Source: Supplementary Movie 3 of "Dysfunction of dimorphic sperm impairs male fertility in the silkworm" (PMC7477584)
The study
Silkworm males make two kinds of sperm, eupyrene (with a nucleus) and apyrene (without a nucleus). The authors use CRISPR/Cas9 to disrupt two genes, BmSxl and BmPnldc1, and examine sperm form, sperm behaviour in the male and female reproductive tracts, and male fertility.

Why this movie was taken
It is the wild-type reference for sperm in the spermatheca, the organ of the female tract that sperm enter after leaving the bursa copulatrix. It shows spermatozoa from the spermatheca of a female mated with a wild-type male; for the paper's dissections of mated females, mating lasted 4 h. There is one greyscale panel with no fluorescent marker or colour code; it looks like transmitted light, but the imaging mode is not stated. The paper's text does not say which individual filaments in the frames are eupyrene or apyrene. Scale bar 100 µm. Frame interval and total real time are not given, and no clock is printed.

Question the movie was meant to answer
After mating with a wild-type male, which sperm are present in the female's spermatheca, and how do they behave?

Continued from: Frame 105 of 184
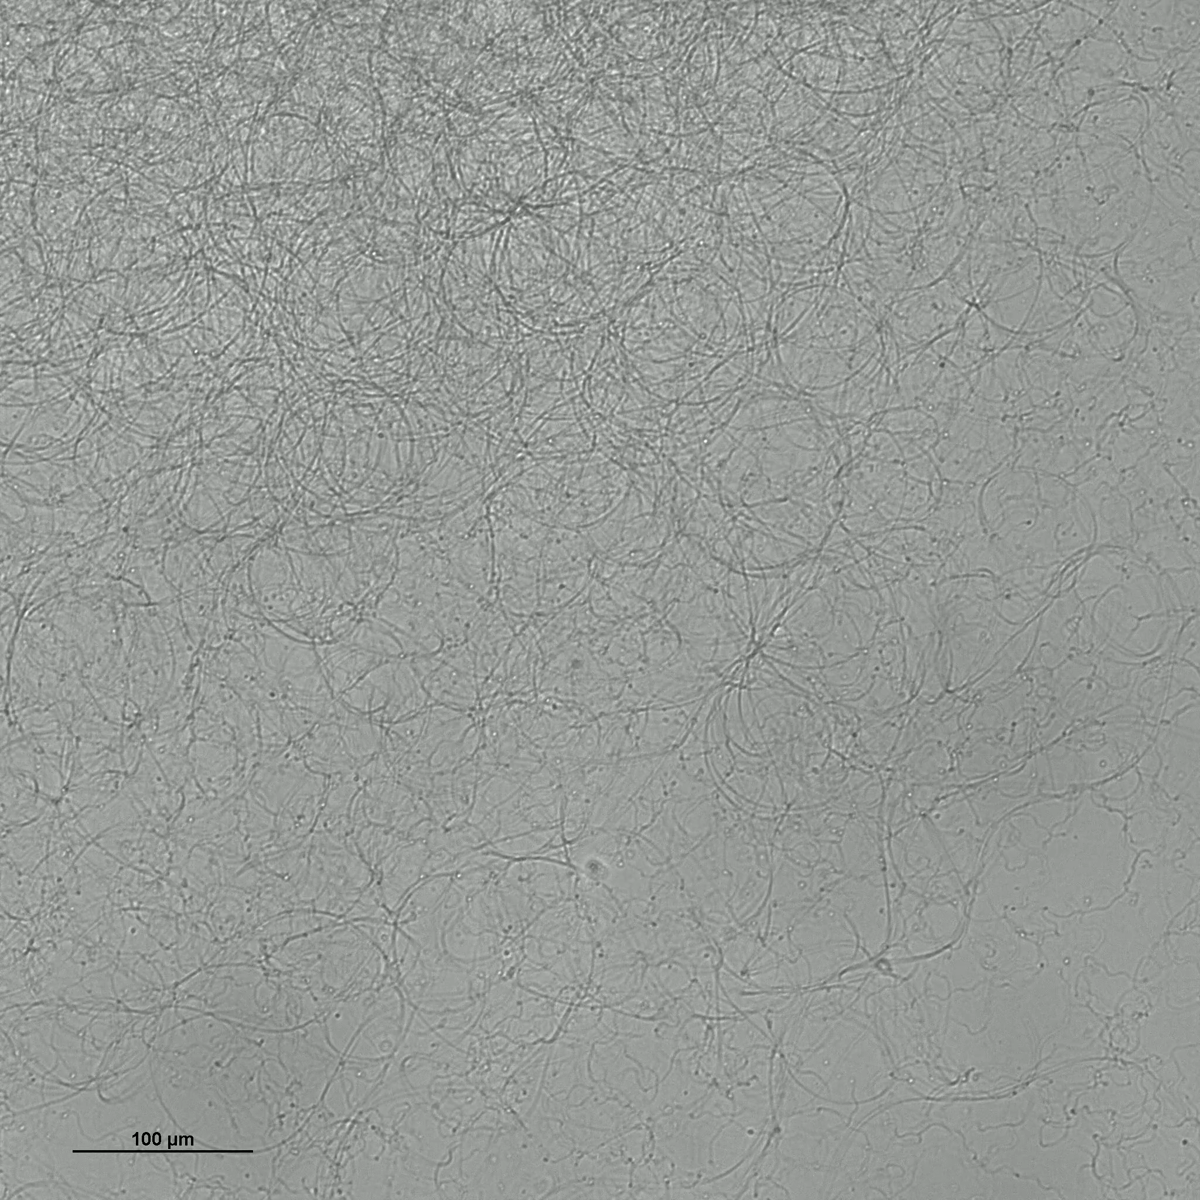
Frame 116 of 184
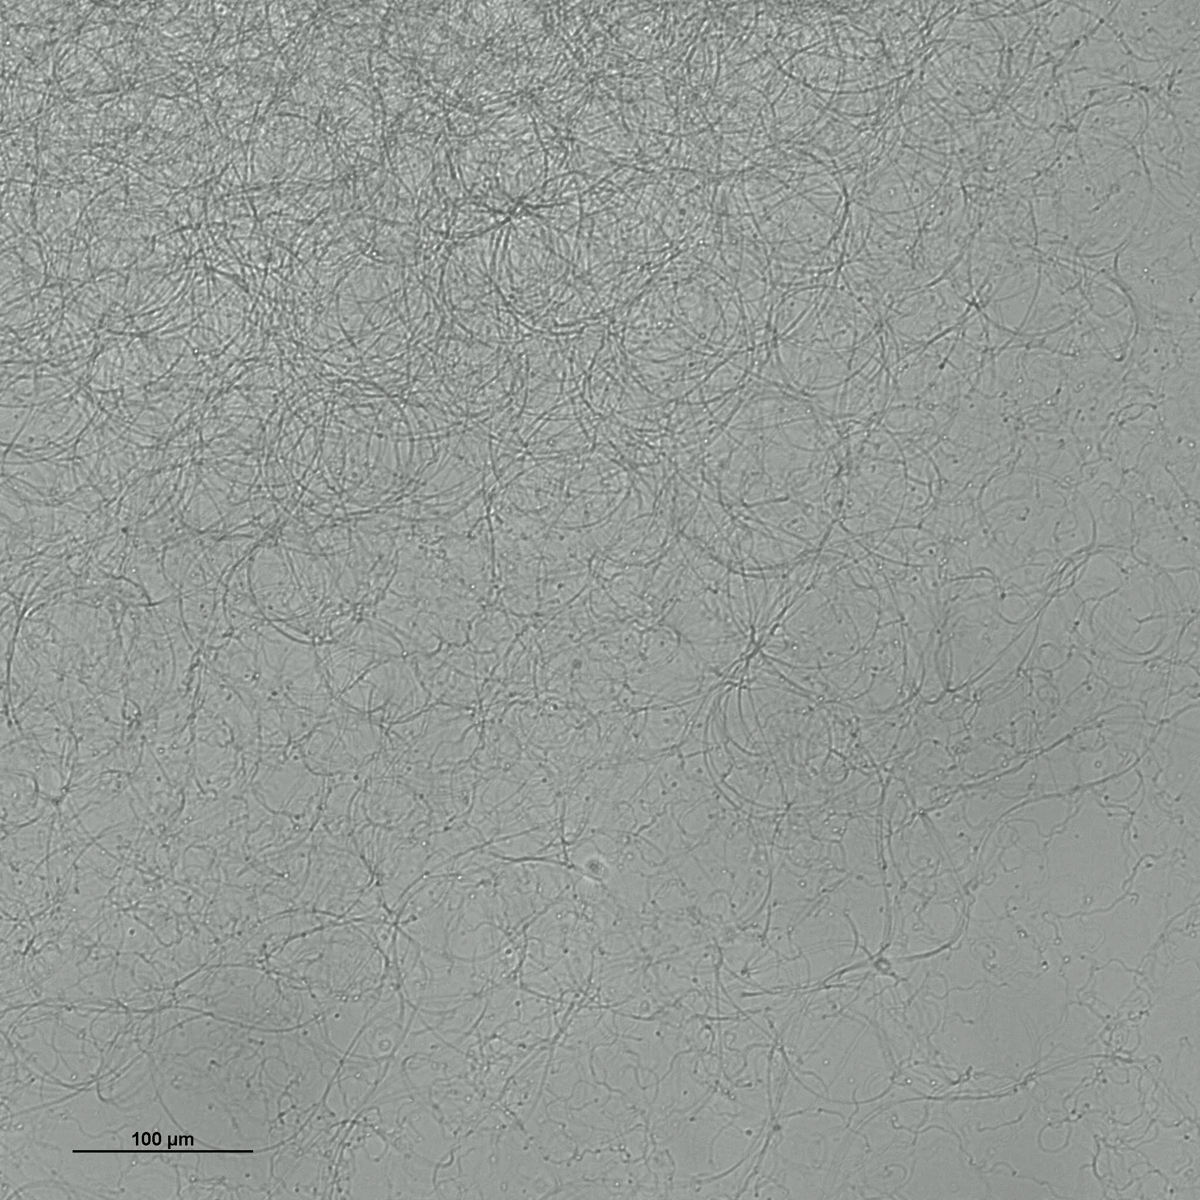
The small loop in the kinked sperm at the sparse side becomes rounder and stays in place, while other kinked filaments change their bends around it. A looped but anchored flagellum can keep bending without going anywhere, which may be why so much activity gives so little travel in this preparation.

The smooth sperm show no comparable change. The broad loop and the thin ring at the sparse edge have nearly the same visible rim as before, and the nested rings shift only their crossings around the same centre. The main star-shaped convergence points stay fixed. The smooth arcs therefore look held in a preferred curve, either by the elasticity of a long flagellum or by adhesion, with slow sliding along the curve still possible. Continuing motion among the kinked sperm shows that the sample has not simply run out of usable energy.

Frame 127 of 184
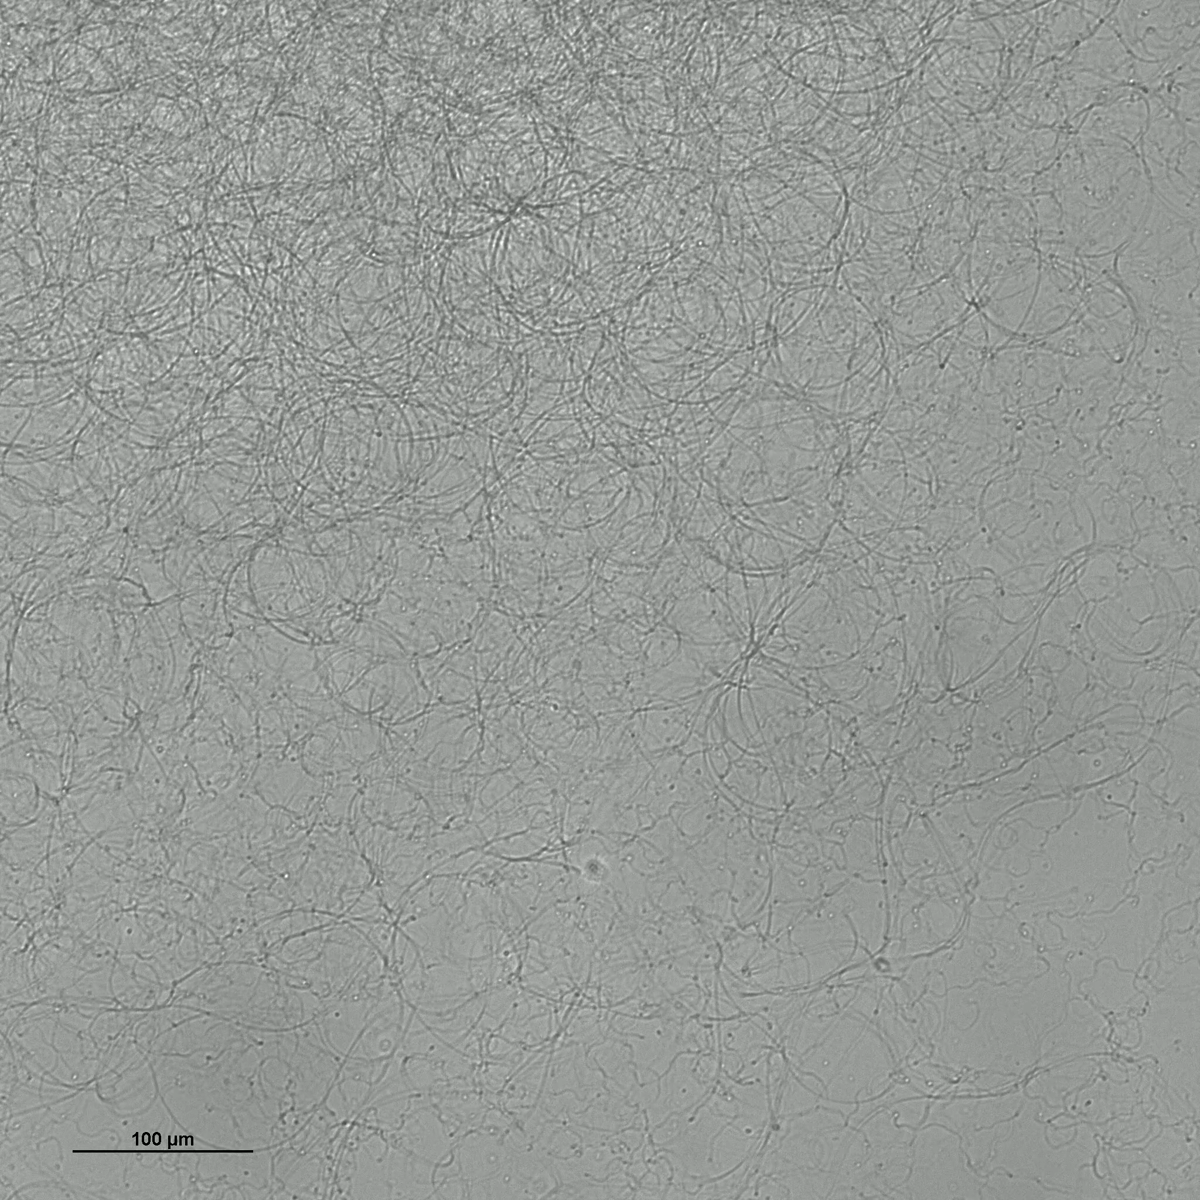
The kinked sperm keep bending with no sign of arrest, and the small loop at the sparse side is retained while filaments around it rearrange. The nested smooth rings shift spacing slightly, and the ring above the larger star-shaped convergence point keeps the nearly complete rim it had before. The broad loop and both main convergence points also hold.

If dynein drives the bending, the active axonemes must still have ATP. Insect sperm carry mitochondrial derivatives along the flagellum that may help supply it, but this movie does not show the energy source. The smooth sperm may have ATP as well and use little of it, or be active only weakly; stillness cannot distinguish these. The persistent difference between neighbouring smooth and kinked sperm in the same fluid argues against exhaustion of the whole sample. No sperm clearly swims free.

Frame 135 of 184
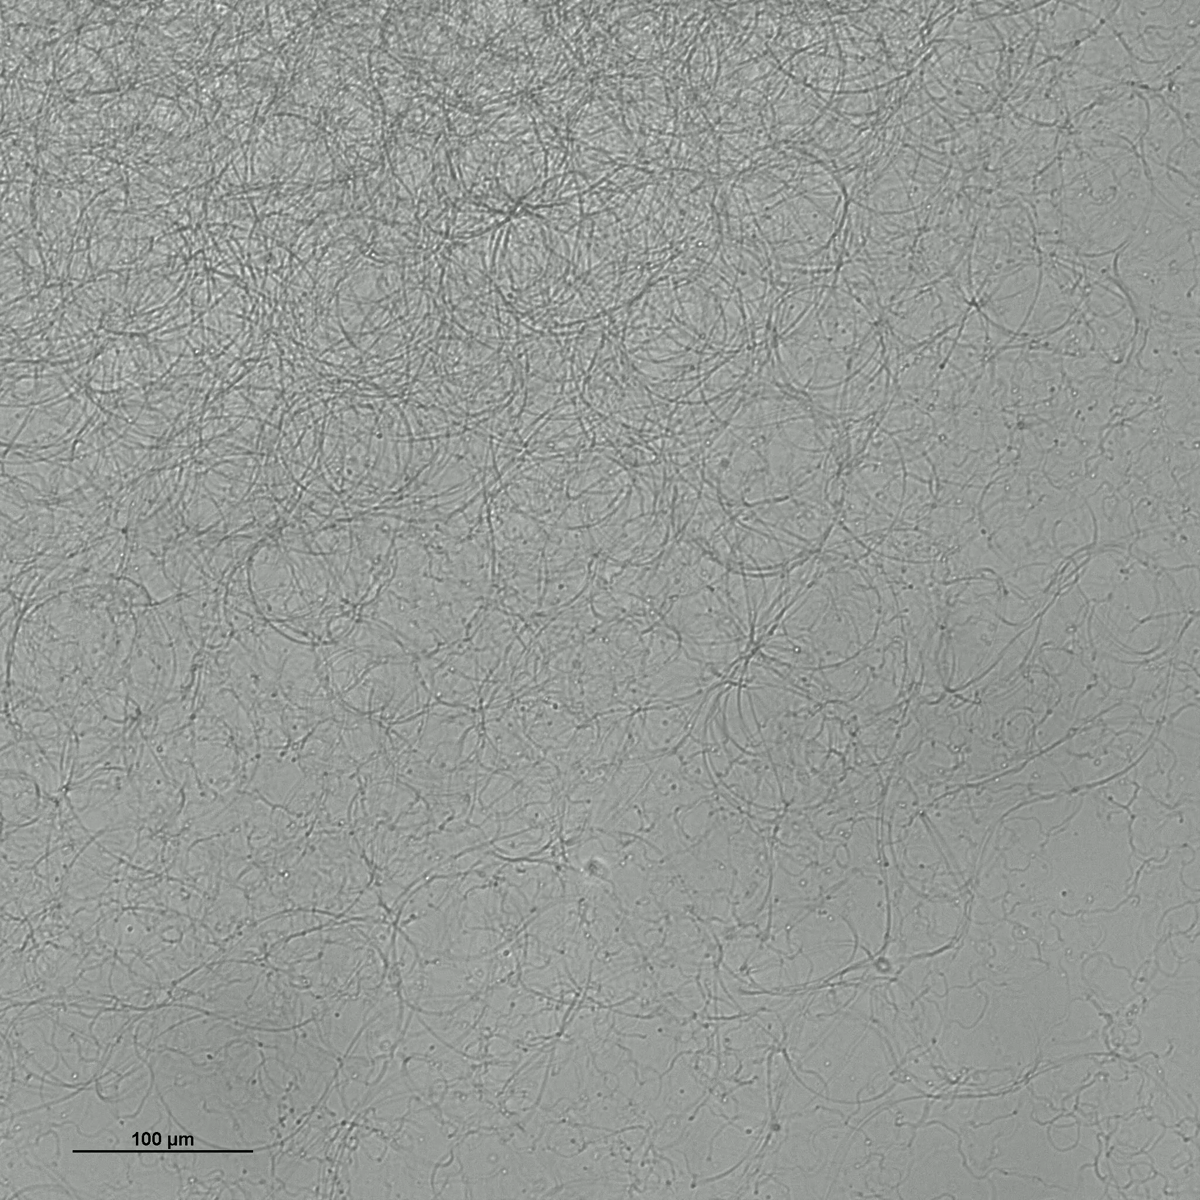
The kinked sperm continue to flex, dark ends shifting and bends forming anew, while the smooth rings and star-shaped convergence points persist. The small loop at the sparse side remains closed and becomes more evenly round. The thin smooth ring nearby shows about as much of its rim as before.

The near-identical postures of some consecutive frames do not show slow flagella, because those frames nearly copy the preceding image. Across genuinely new views, a kinked sperm can usually still be recognised from one to the next, with its bends slightly displaced. That fits either slow bending or faster beating sampled at intervals; without a clock the two cannot be separated. What can be compared is the two forms under the same sampling, and the kinked sperm change more than the smooth ones. No sperm is clearly seen swimming out of the tangle.

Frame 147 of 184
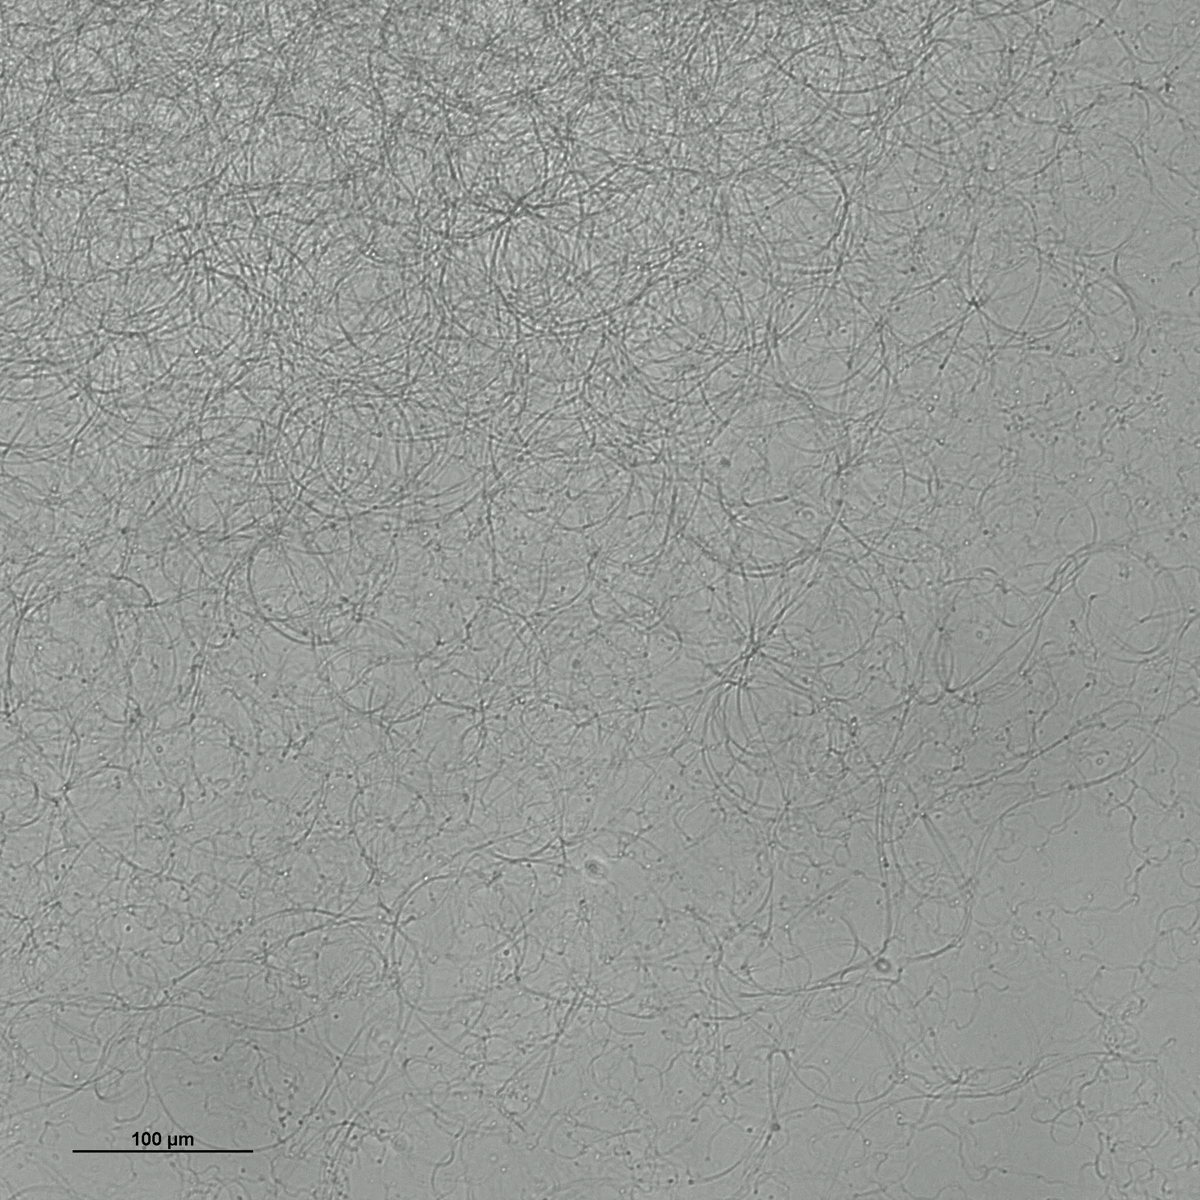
The smooth rings remain stable together while the kinked sperm change. The broad loop, the ring at the near edge of the mat and the thin ring at the sparse edge each keep about the same visible rim, and both main star-shaped convergence points hold. Kinked filaments take new bends among them, and the small loop made by one of these sperm shifts its crossing point without opening.

The thin ring, about 65 µm across, has a circumference near 200 µm. A single moth sperm could plausibly fill much of it, and in Lepidoptera the eupyrene sperm are the longer type (PMC10926456), which agrees with smooth rings being eupyrene. Several sperm lying along one another could make the same ring. Its persistence suggests a preferred or attached curve more than a chance posture. No sperm clearly swims free.

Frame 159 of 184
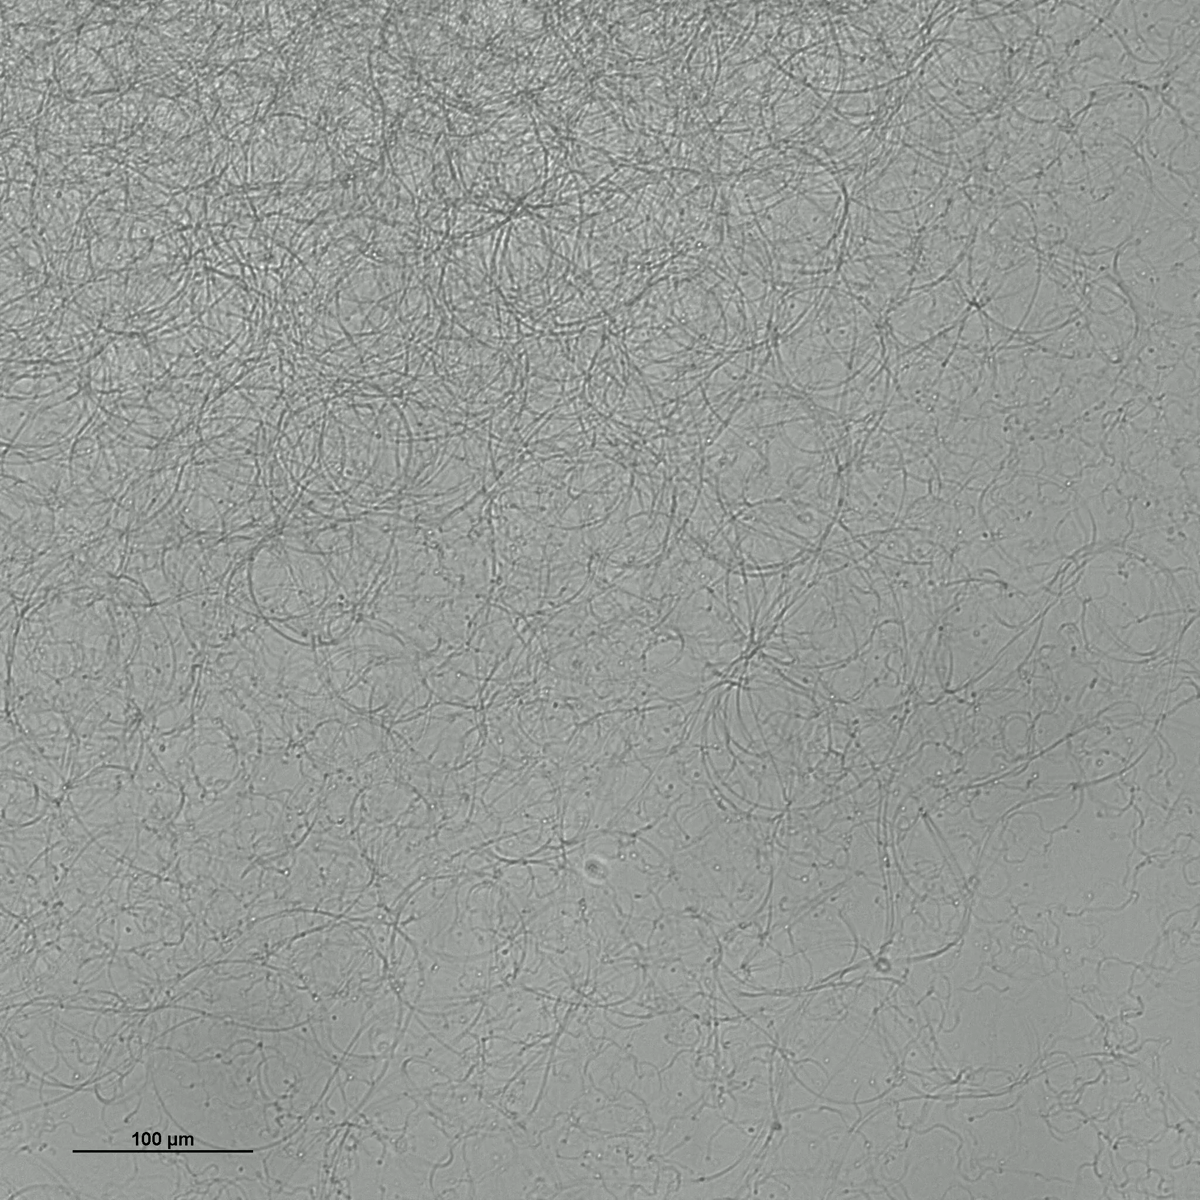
A kinked sperm at the sparse side reworks its small loop: the lower side weakens and a loop reappears slightly to one side, while the smooth arcs nearby hold. Reshaping of one flagellum beside steady neighbours again points to local bending, although a second filament crossing the first could contribute to the new loop.

At the edge of the mat, the large ring above the larger star-shaped convergence point is still nearly complete and about 100 µm across. It did not close during this interval, and the strands running up to it from the convergence point did not become sparser. The ring is wider than the broad loop and thin ring, each near 65 to 70 µm, so one shared curvature is too simple for smooth sperm; attachments and neighbours probably help set each size. No sperm clearly swims free.

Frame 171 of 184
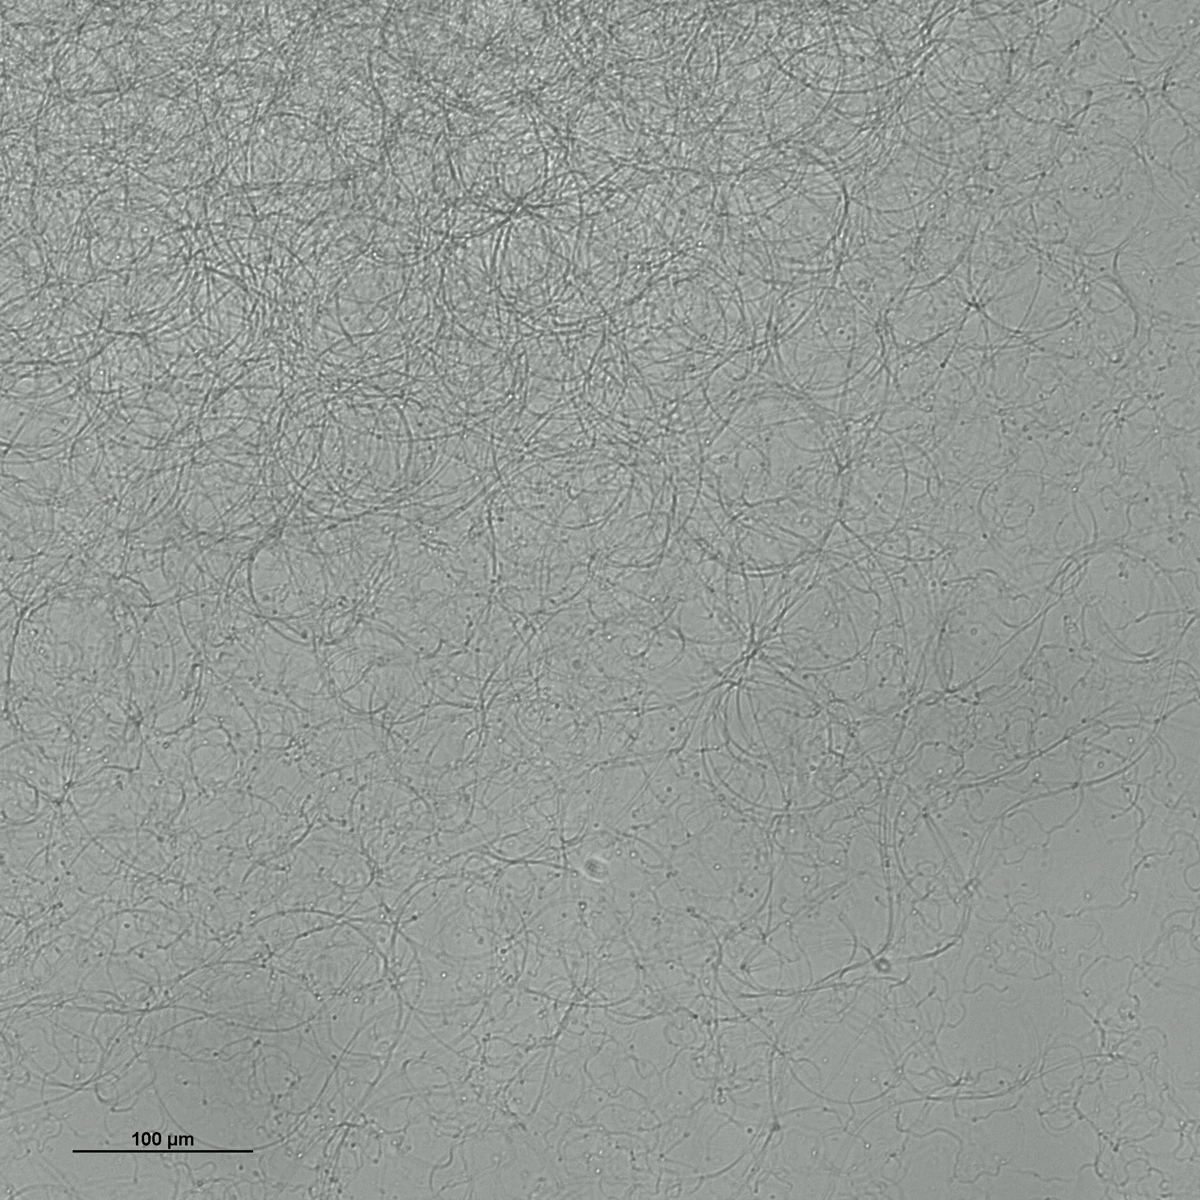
The broad smooth loop below the nested rings loosens slightly: part of its rim becomes fainter, although its outer curve is still recognisable. Strands may have separated or slid along the rim, or tilted to another depth. The change is local, since the large ring at the edge of the mat keeps its rim and both main star-shaped convergence points hold, so drift of the whole preparation does not explain it. Strands above the larger convergence point still fan out in much the same arrangement.

The loosening shows that the smooth, probably eupyrene, sperm are not rigidly fixed. Their own weak bending could do this, but kinked sperm lie within and beside the loop and may have pushed strands apart. Those kinked sperm keep changing posture faster than the arcs. No sperm clearly swims free.

